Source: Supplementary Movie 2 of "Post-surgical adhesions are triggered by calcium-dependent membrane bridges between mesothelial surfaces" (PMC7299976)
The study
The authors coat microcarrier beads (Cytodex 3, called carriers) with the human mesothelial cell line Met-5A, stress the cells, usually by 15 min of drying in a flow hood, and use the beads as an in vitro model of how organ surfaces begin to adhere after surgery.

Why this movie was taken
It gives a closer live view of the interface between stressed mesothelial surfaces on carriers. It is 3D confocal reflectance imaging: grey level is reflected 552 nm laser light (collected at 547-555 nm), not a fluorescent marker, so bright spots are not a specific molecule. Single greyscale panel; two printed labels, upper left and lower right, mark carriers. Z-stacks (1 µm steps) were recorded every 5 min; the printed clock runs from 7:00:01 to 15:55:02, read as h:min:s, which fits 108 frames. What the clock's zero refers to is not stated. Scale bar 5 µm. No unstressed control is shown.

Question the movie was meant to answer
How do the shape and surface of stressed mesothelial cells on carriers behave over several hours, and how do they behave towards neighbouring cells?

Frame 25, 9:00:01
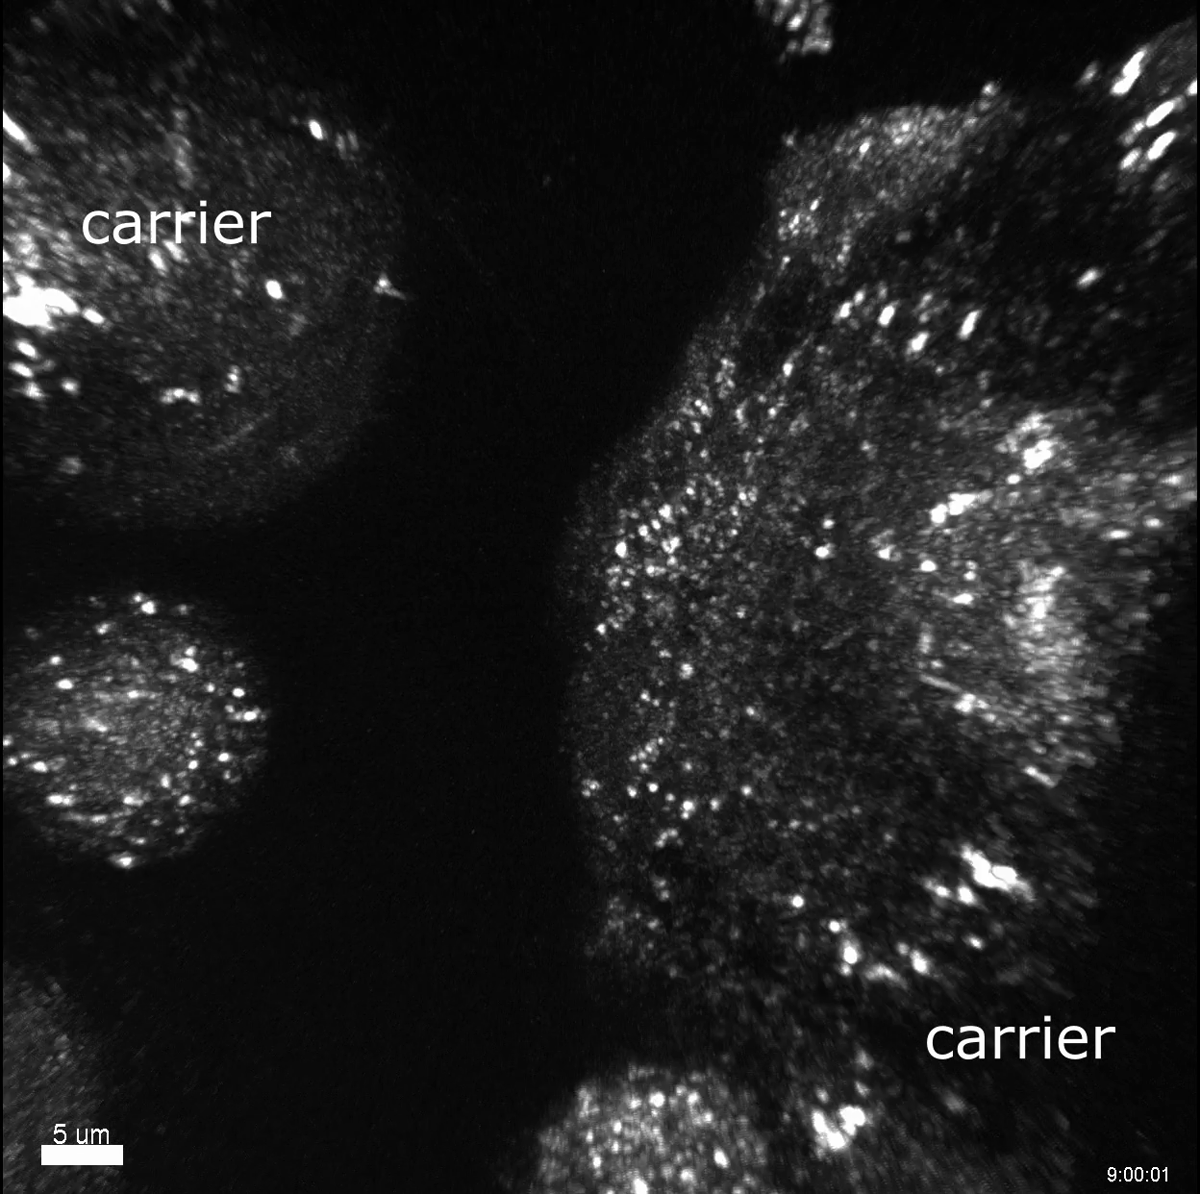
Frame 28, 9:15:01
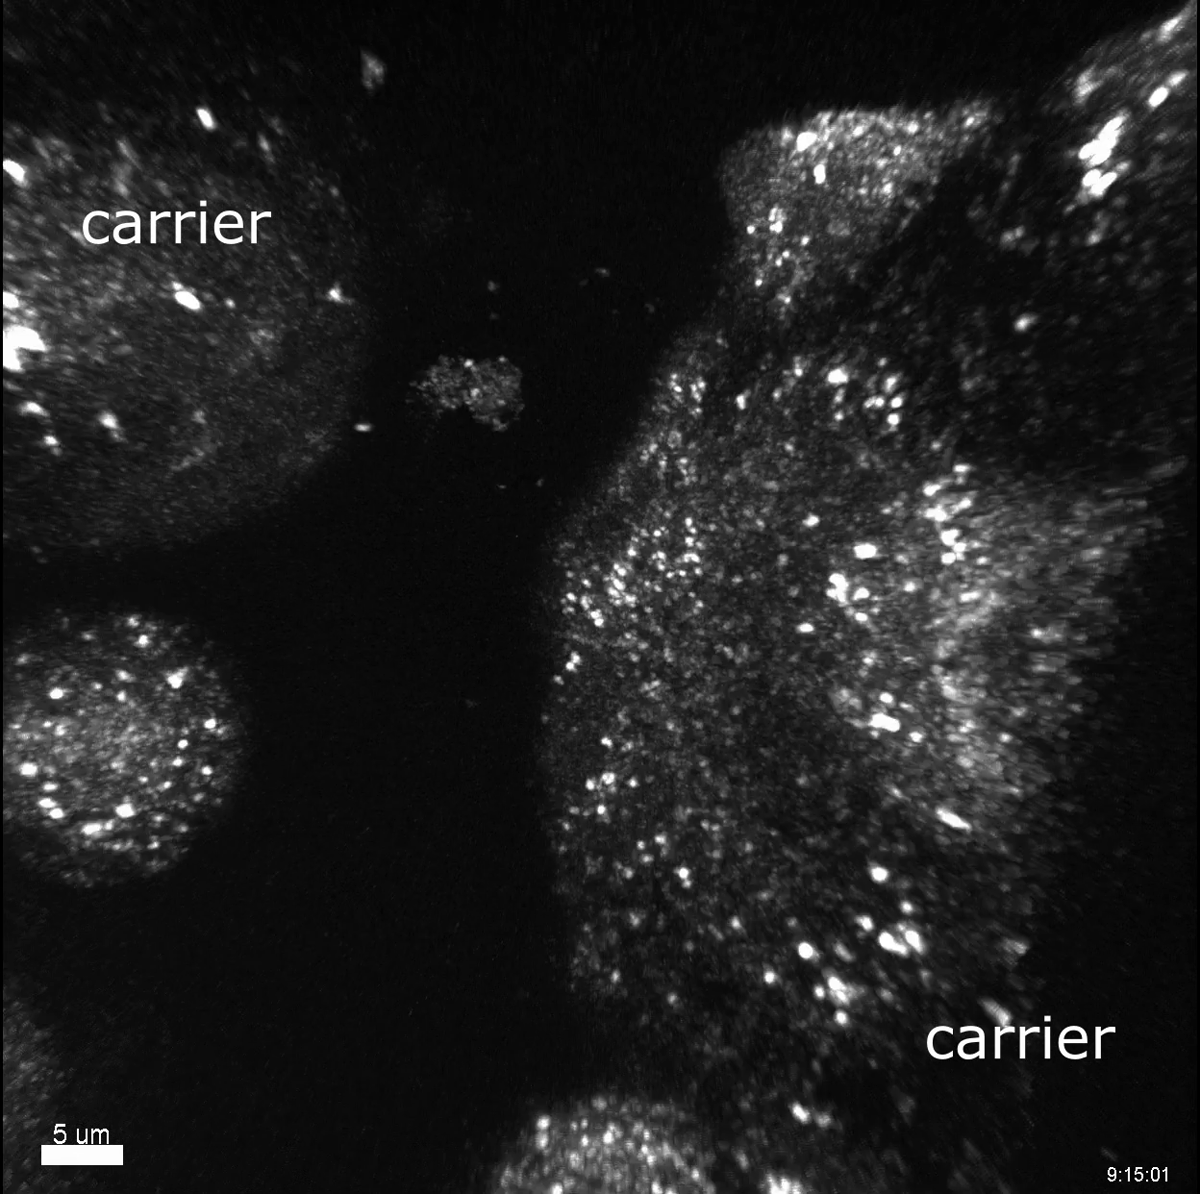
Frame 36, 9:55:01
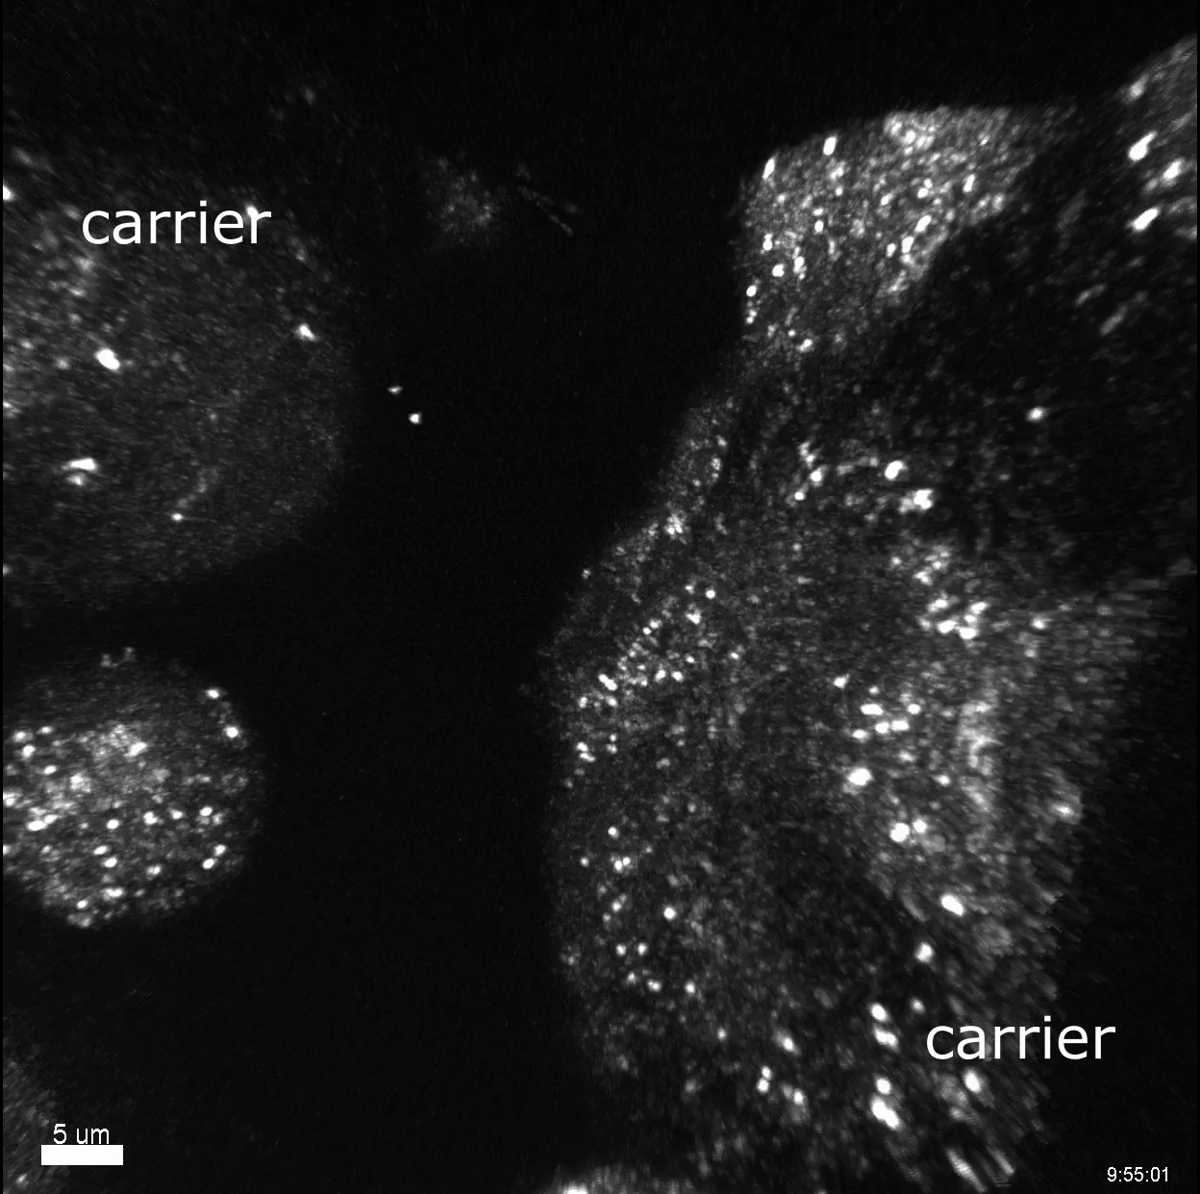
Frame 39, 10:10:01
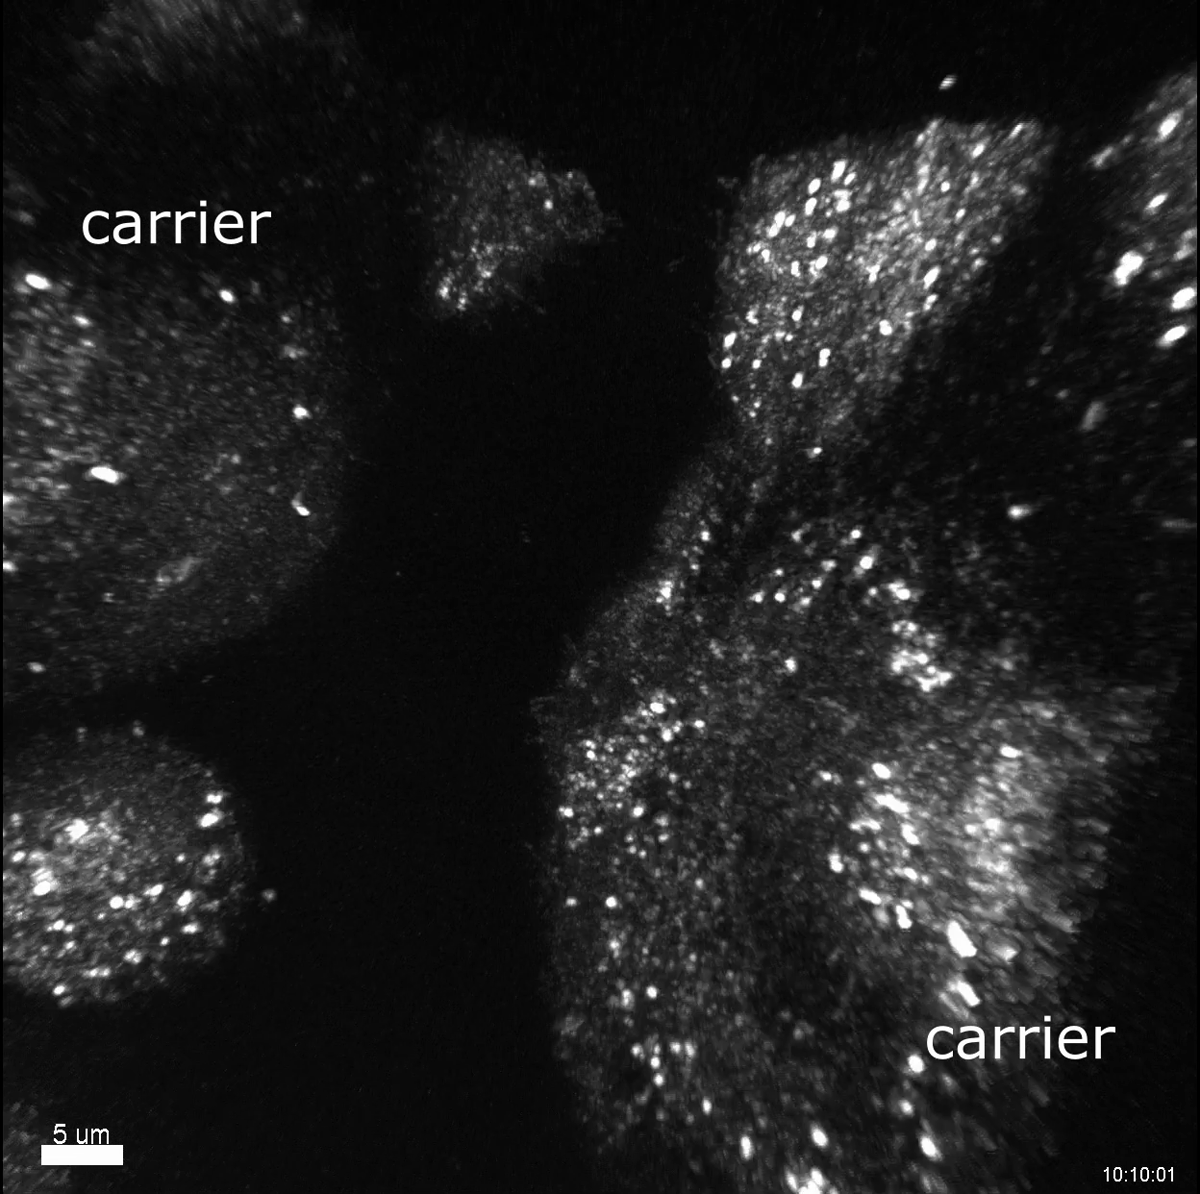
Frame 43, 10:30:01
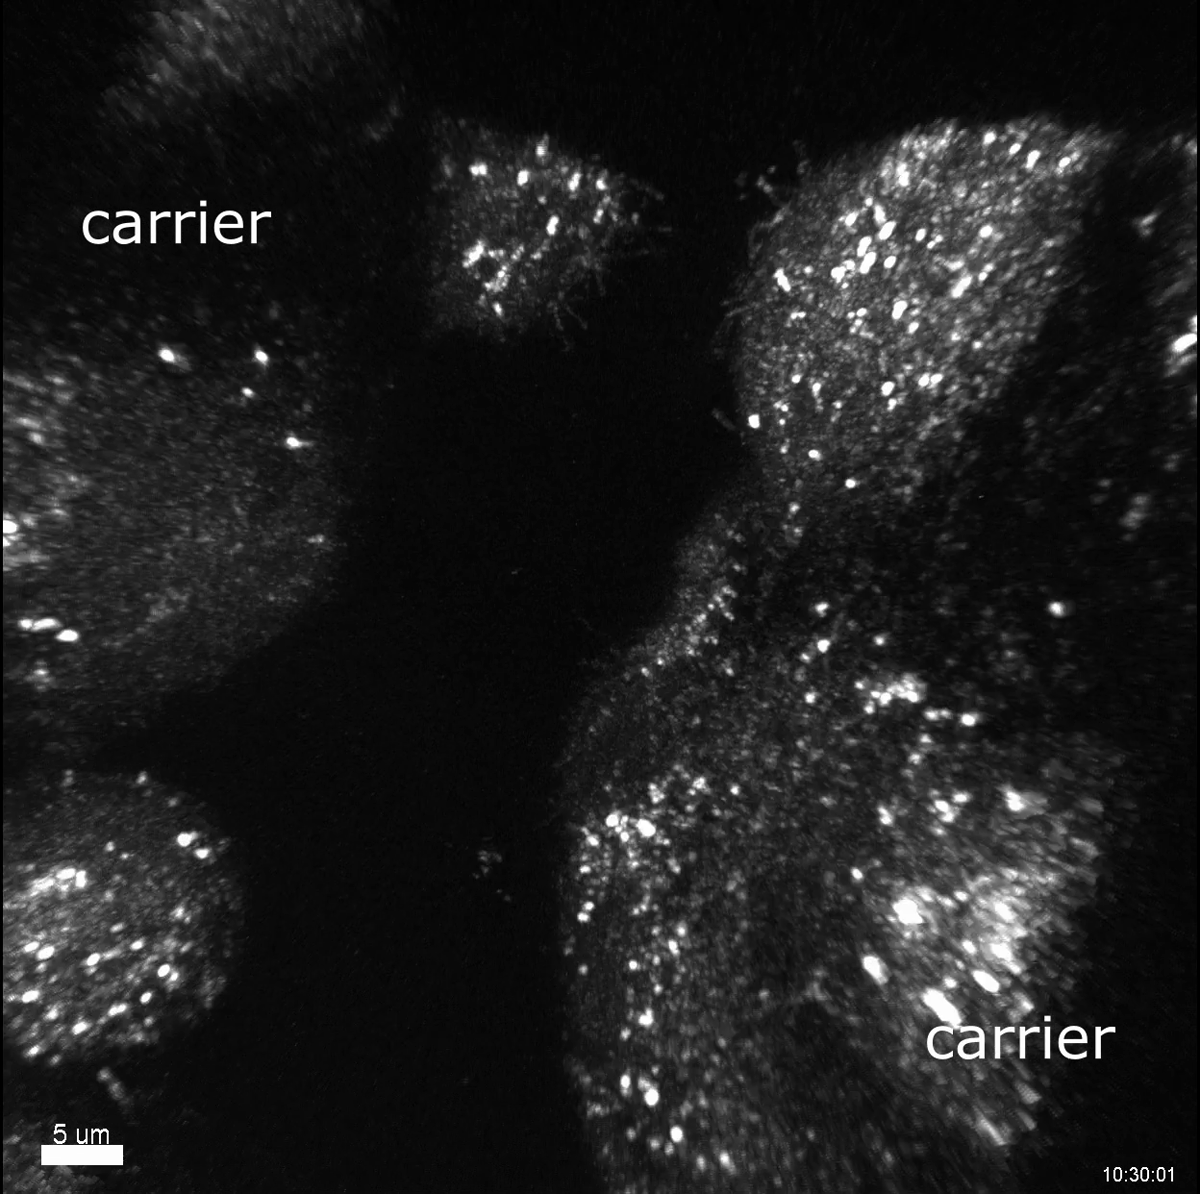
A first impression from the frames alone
Smooth, clear-edged stressed cells give way to hair-covered ones over hours. Seen: at 7:00-9:00 the upper left cell has a smooth rim with one small spike and a broad granule-poor margin. Hairs of about 1-4 µm appear on the shoulder from 9:45, on the wedge from about 10:05, and on the upper left cell from about 12:05. By 14:20-15:55 the upper left cell is fringed along most of its free rim, and its face looks stubbly, as if hairs are also seen end-on. Known: mesothelium normally bears microvilli, and rounded or blebbing cells can store excess membrane. Inference: cells may pass from a smooth, bleb-like state to one with rebuilt microvilli or filopodia, the later state being better able to tangle with a neighbour. Rotation exposing a different face is the main alternative.

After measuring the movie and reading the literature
Hairs increase steadily on only one cell
In this movie one of four measured stressed mesothelial cells goes steadily from a mostly smooth edge to a hairy one over hours, but whether it grew new hairs or turned a different side to the microscope could not be settled, and other cells carry hairs earlier or gain them irregularly.

Two needed tests come first because they are missing. I could not show that the same face of the cell stays in view: the tracked patch in a check included the rim, so it could not reveal rotation. There is also no unstressed control, marker or known clock zero. The cause of any change is therefore untested.

What is seen: the hairs are real, short rods of a few micrometres that stand out from the rims and change from one 5 min frame to the next. Of the three cells named by the reader, one is seen to pass from mostly smooth to hairy. On the upper left cell the count rises from 1.1 to 5.3 per 10 µm of rim, or from 0.6 to about 3 after subtracting the count farther out. Late frames that were dimmed and blurred still gave 3.5, against 1.65 in real early frames, though brightness and noise were not fully matched. First clear hairs appear near 10:55-11:15, as the cell narrows from a dome to a tapered form.

The others differ. The wedge has hairs beside it when it is a small cap entering the view. The shoulder has a hair when first seen, gains more, then shows fewer while it dims. The central cell has hairs at 8:40-8:50, in the period called smooth, and its count is irregular. The small round cell stays smooth until a modest late rise. Against my own reading, all four scored cells end higher than they start; that fits either a slow, unsynchronised gain or a scene-wide change in view. A steady rise is seen in 1 of 4.

My best account, at about 45%, is ordinary protrusion activity at different times on different cells; beads turning to show other faces is close behind at 35%. A passage from a bleb-like state to rebuilt microvilli has no specific support, since no bleb behaviour is seen.

The source paper uses this movie for 'highly dynamic protrusions'. Its Fig. 2b, by eye, pairs about frame 23 with about frame 58, different cells, called connecting nanotubes. Supplementary Fig. 4 shows more protrusions after stress at 24 h. Rat mesothelium after dry gas has rounded cells with collapsed microvilli. Among five other movies only Movie 3 could have shown the passage, and eight frames by eye did not.

What is left as new is small: a per-cell time course in one movie. Immobilised beads with a membrane label, with and without drying, would settle it.

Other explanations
1. Turning or rising beads expose other faces (about 35% as the main cause for the upper left cell; clearly contributes for shoulder and wedge, which enter the view during the movie). For: whole field drifts; patch correlations over 3 frames are poor after frame 56; in a check the patch nears the rim, 52 to 27 px over frames 29-46 and down to 7 px at frame 66, and the third seed moved from 50 to 14-28 px over frames 21-34. Against: granules near the rim by eye, frames 43-60, weak.
2. Better optical visibility (about 12%). For: brighter, sharper late upper left cell and lower noise, hence lower threshold. Against: degraded late frames 3.49 versus 1.65; the central cell rises without brightening.
3. A bleb-like to microvillus recovery programme shared by stressed cells (about 5%). For: 4 of 4 scored cells end higher. Against: only 1 of 4 rises steadily; hairs on the central cell at 8:40 and on the wedge from frame 36; no bleb dynamics seen, no marker, no control.
4. Retraction fibres left as the cell narrows (about 3%). For: timing with reshaping. Against: hairs are short and move between frames. Not tested.

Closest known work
Nearest: PMC7299976, the source (opened): same movie; reports protrusions arising after stress (4-12 h in mice, 24 h in culture). Left as new: only a per-cell count over about 9 h in 1 movie, showing a steady rise on 1 of 4 cells.
PMC3707227 (opened by passages): rat mesothelium 12 h after dry gas has rounded cells with collapsed, poorly defined microvilli; prominent microvilli with humid warm gas. Same: dried, rounded, hair-poor surface. Differs: fixed tissue, one time point, no recovery.
PMC4807848 (opening only): rounded cells store excess surface in bleb-like protrusions; not mesothelium.
PMC4660203 (opening only): fluid shear triggers microvilli in trophoblast cells; other cell and cue.
PMC7817837 (opening only): actin cortex reassembly in retracting blebs; other process.
Six searches gave no paper following hairs on single dried mesothelial cells live; this is a limited search of titles and abstracts.

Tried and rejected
A check: patch tracking against rotation; rejected on review because the patch included the rim; second seed sat at distance 0 and slid along the rim; third seed drifted towards the rim. A check: elongated-object counter, rejected because objects in gaps between cells dominated; its wedge counts (7.9 rising to 35 per 100 µm) would favour the reader but share that flaw, and its upper left counts rise too (4.2 to 12.2). A check: full-frame rim analysis gave no output; re-run on every second frame as a check. A check: dimming/blur control, informative but not fully matched, upper left cell only; planting synthetic hairs in early frames was not done. A check: no repeated frames or splice seen (mean frame difference 4.9-18), saturation 0.4-1.4%. The claim that the late face is stubbly with hairs seen end-on could not be separated from granules. My first draft said the shoulder ends with fewer hairs than at first; after subtracting the outside count (1.10 to 1.44) that does not hold and is withdrawn.

